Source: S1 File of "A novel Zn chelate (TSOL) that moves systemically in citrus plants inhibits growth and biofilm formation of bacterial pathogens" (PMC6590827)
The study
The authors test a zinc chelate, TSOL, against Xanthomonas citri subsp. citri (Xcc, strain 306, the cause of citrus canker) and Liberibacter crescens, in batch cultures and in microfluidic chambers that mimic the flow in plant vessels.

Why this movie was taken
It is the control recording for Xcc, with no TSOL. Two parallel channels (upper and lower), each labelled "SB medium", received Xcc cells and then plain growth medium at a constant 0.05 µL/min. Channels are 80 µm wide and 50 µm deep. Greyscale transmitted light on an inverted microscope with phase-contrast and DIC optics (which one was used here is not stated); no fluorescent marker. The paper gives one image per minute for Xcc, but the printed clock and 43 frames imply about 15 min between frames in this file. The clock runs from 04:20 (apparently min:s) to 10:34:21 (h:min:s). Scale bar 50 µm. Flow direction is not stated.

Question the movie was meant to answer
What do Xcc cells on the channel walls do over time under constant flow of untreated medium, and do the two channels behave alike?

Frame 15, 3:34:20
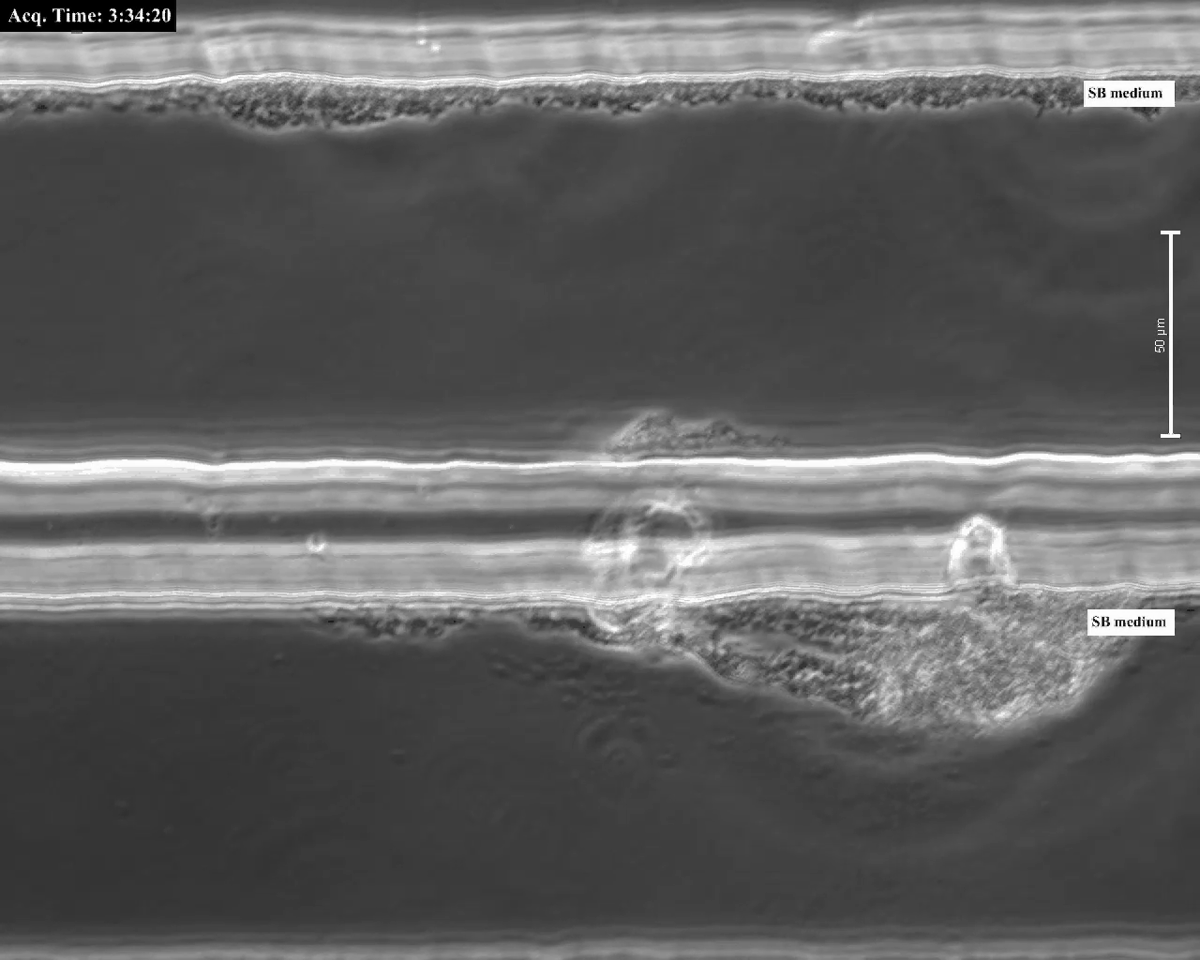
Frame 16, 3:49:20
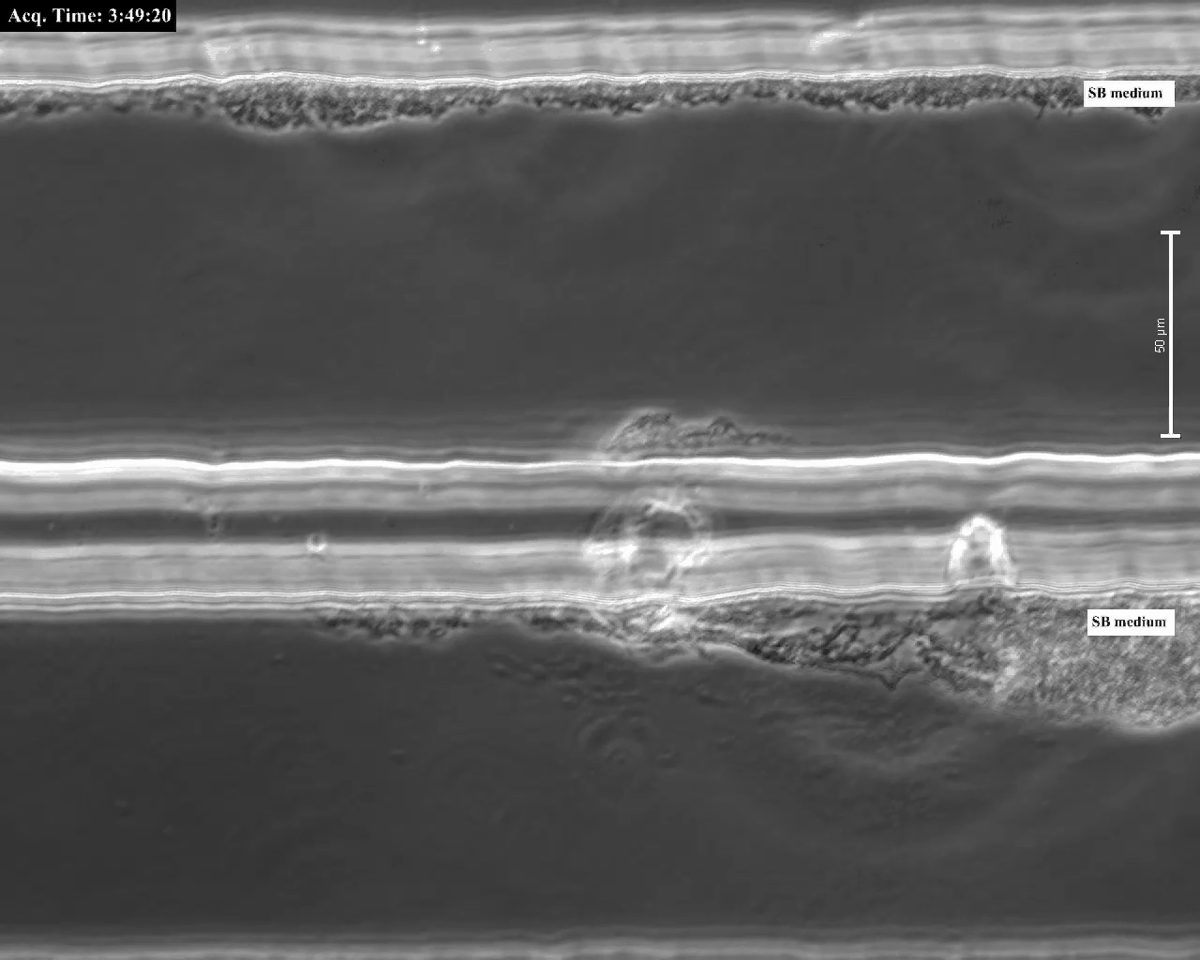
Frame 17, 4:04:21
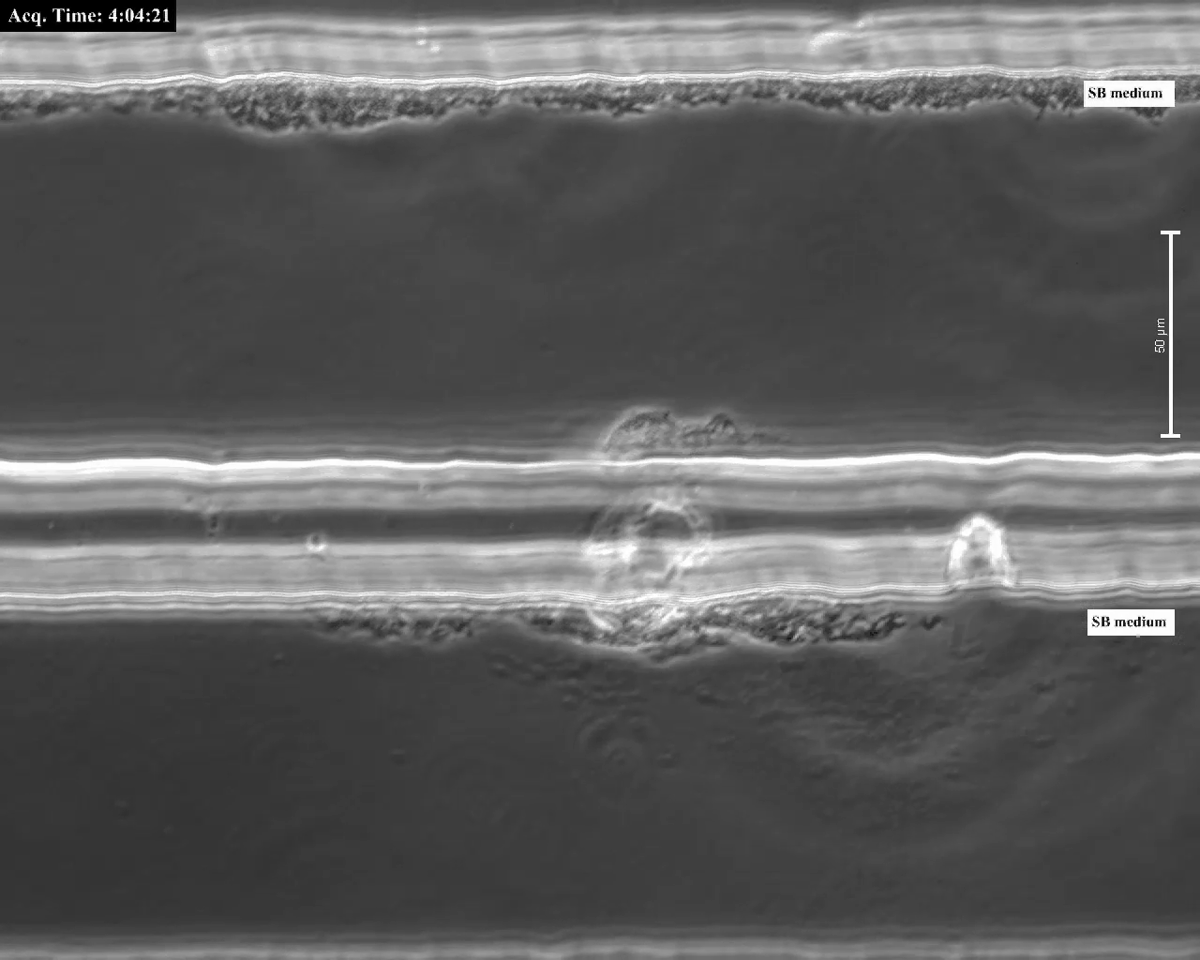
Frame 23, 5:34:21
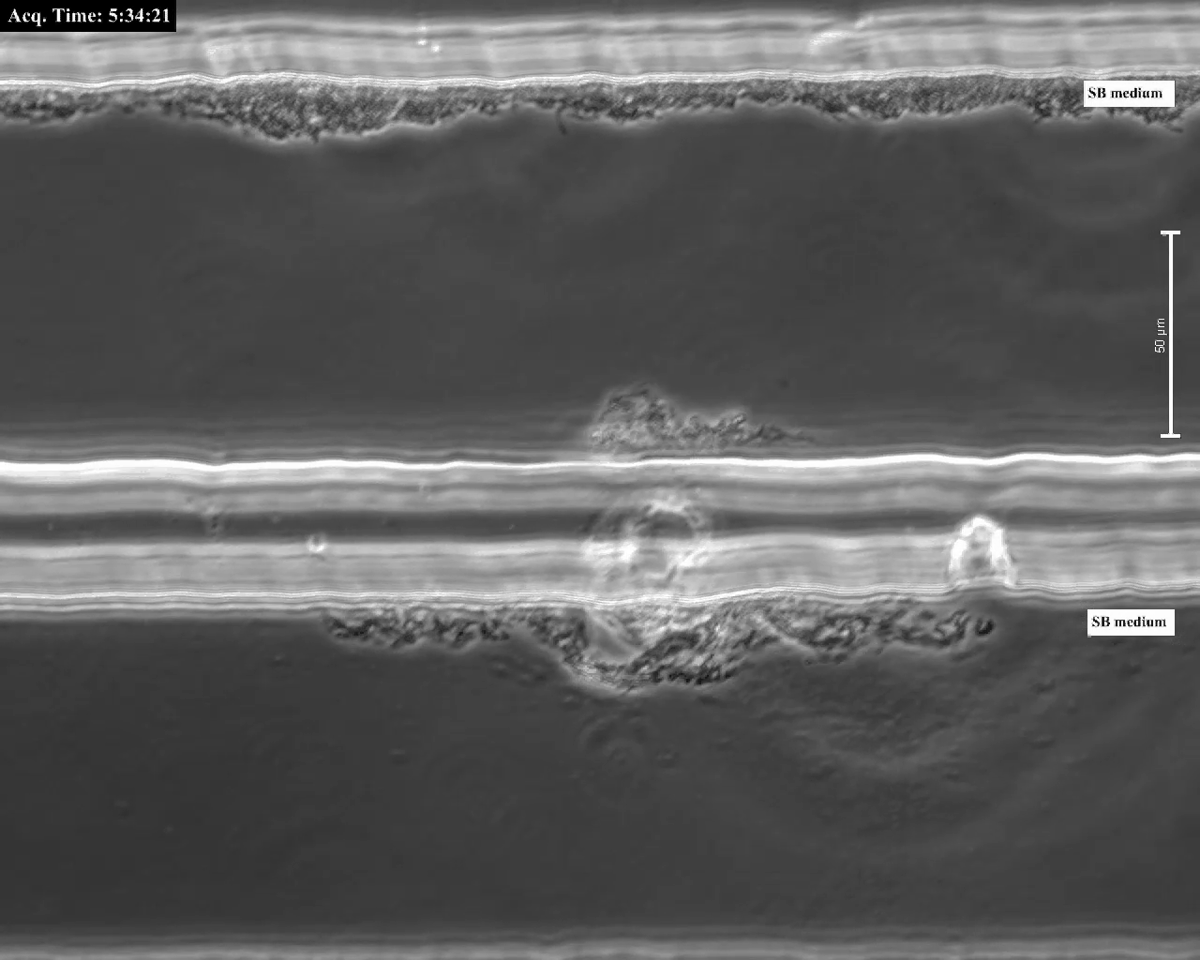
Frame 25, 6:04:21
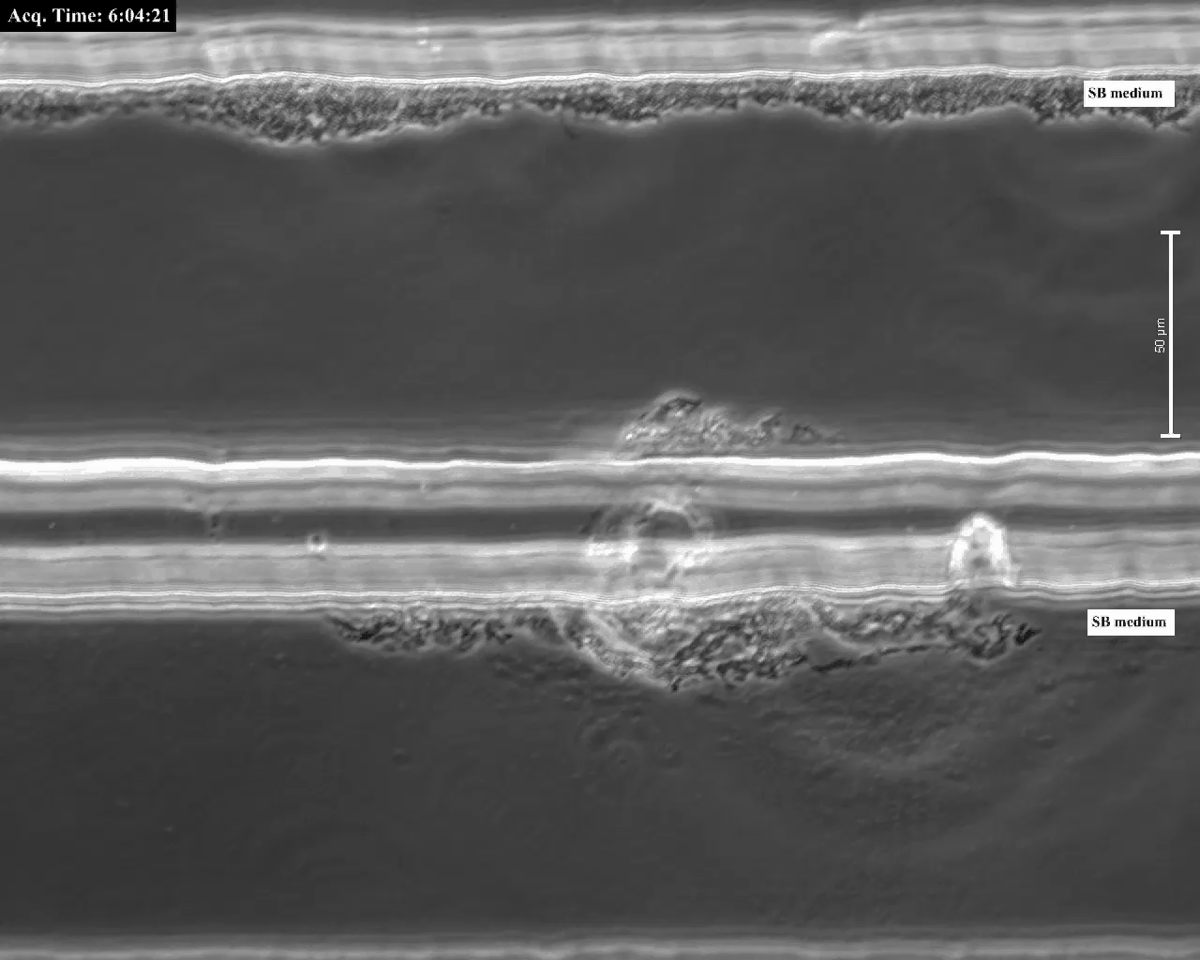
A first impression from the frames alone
A small separate cell clump keeps pace with the stub tip across a clear gap, suggesting an invisible matrix tether. Seen: after the dome leaves, a dark dot about the size of a few cells sits roughly 3-5 µm beyond the stub tip. In frames 17, 19, 20, 21 and 22 it stays just ahead of the tip with a nearly constant gap, while both advance about 11-14 µm downstream. By frame 23 it is part of the tip. Established: loose cells in this flow should leave within seconds. Inference: the dot is probably held by transparent matrix or stretched polymer left from the torn tail, or both are carried on a slowly creeping matrix layer. The notes infer matrix only from bulk cohesion, so this would be a more local sign of load-bearing material between cells. Independent wall adhesion with matching creep, or an out-of-focus cell bridge, are alternatives.

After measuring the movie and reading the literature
Tiny cell clump creeps with biofilm across gap
In one untreated movie, one clump a few bacteria in size sat just downstream of a torn biofilm and crept along with it for over two hours while the gap slowly closed, so something unseen held it, but the movie does not show what that was or that it was a stretched tether.

What holds the clump was not tested and cannot be with this recording: there is no stain, focal stack or flow pulse. What follows rests on one clump, one second dot and one line in one channel.

After the large dome of Xcc biofilm leaves the lower channel between frames 16 and 17, a stub remains on the wall. Just downstream sits a small V-shaped clump, about 4 µm across, probably two to four cells. It is real: the same shape is followed in 10 of 10 frames while wall and floor marks stay within 2 px.

Clump and stub tip creep downstream together. From frame 17 to 23 the clump moves 13.2 µm and the tip 16.3 µm; both jump about 6 µm at the next frame. The medium averages 208 µm/s, so a free clump would be gone. Something holds it.

Two details of the first reading fail. The gap is not constant: centre distance shrinks from 7.8 to 4.2 µm by frame 24 and only then stays fixed. And about 3 µm still separates clump and tip at frame 23. Patches within the stub keep their spacing, so the clump lags a nearly rigid body. A strand stretched by flow should hold or lengthen the gap; this one closes. I favour a soft matrix shared by stub and clump, sliding along the wall, but this is inference. Bright phase halo fills the gap and could hide bridging cells; in the upper channel a similar blob is visibly joined to its tail by a dark arm.

Later another dot leaves the clump behind at a steady 21.8 µm/h in frames 25-29. It lies on a faint dark line present in 8 of 8 frames 24-31 and in 0 of 7 frames 17-23, continuous downstream to the image edge and absent from control bands. A matrix thread is the natural reading; a streak of shed cells is possible. It does not prove the tether: the line is downstream of the dot, appears late, and was not traced back to the stub. The dot also shows that slow travel does not require keeping pace.

The paper passages read do not describe this; Fig 4A shows two frames without the clump. S2 gives 0 of 1 clear repeats.

The biology is mostly familiar. Strain 306 makes DNA-containing fibres linking cells, and streamers elsewhere carry cells in creeping, nearly invisible polymer. What is left is a live instance under flow: a new case of a known kind. DNA and lectin stains with focal stacks would decide; the one-minute frames stated in Methods, if kept, could already separate joint steps from independent sliding.

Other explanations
1. Cells bridging the gap out of focus or under the halo. For: halo brightens the gap; one focal plane in a 50 µm deep channel; in the upper channel a comparable blob ahead of a tail is visibly joined by a dark arm. Against: the gap narrows steadily while stub features keep their spacing. About 27%.
2. Independent wall attachment with slow sliding, rolling or pilus-driven movement. For: clump 19% slower than the tip; the second dot travels alone at 21.8 µm/h. Against: shared jump at frame 24 and rigid spacing in frames 24-26, though contact pushing across a 2 µm gap could explain both. About 17%.
3. Elastic tether stretched by the flow as sole mechanism (the first reader's title). For: clump is downstream and held. Against: gap closes; no recoil seen; no lengthening during the jump. About 5%.
4. Artefact (drift, dust, compression, label). Against: static marks hold within 2 px; the shape persists over 10 frames. About 1%.
For the faint line: a matrix thread is the likelier reading (8 of 8 frames, same height as the dot), but a streak of shed cells during exposure is not excluded; S2 frames 15 and 21 show flow streaks.

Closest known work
Nearest: PMC4889101 (opened). eDNA fibres in the same strain Xcc 306 connect cells and aggregates, and in exponential cultures of Xcc over a long distance; also in twitching zones. Same: extracellular strands joining separated Xcc cells. Differs: stained preparations without flow, no joint motion in time. Left as new: live joint creep of one separate clump with a stub under flow, and one dot travelling on a faint line.
PMC4997318 (opened): streamers in creeping flow; EPS invisible, cells sparse, beads reveal creep and failure. Differs: Pseudomonas flocs, pillars, faster flow, no closing gap.
PMC4538384 (opened): EPS almost transparent in brightfield; streamer regions without visible bacteria revealed by beads. Differs as above.
PMC8352988 (opened): model of viscoelastic biofilm creeping downstream at nearly constant speed over hours. Simulation, no separate clump.
PMC10710452 (opened): states DNA forms the backbone of streamers; different species.

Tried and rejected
Drift: wall and floor marks move no more than 2 px and do not follow the clump. Strand inside the gap: masked by halo, no conclusion. Line ahead of the clump in frames 17-23: none coherent. Line behind the second dot, towards the stub: not established. Upstream stub tracking: match fell to 0.24, discarded. Upper-channel blob as a repeat: joined by a visible arm; tracker jumped back 12 px at frame 24 and its tail match fell to 0.39, discarded. S2 tail dots: not trackable at 20 min spacing.

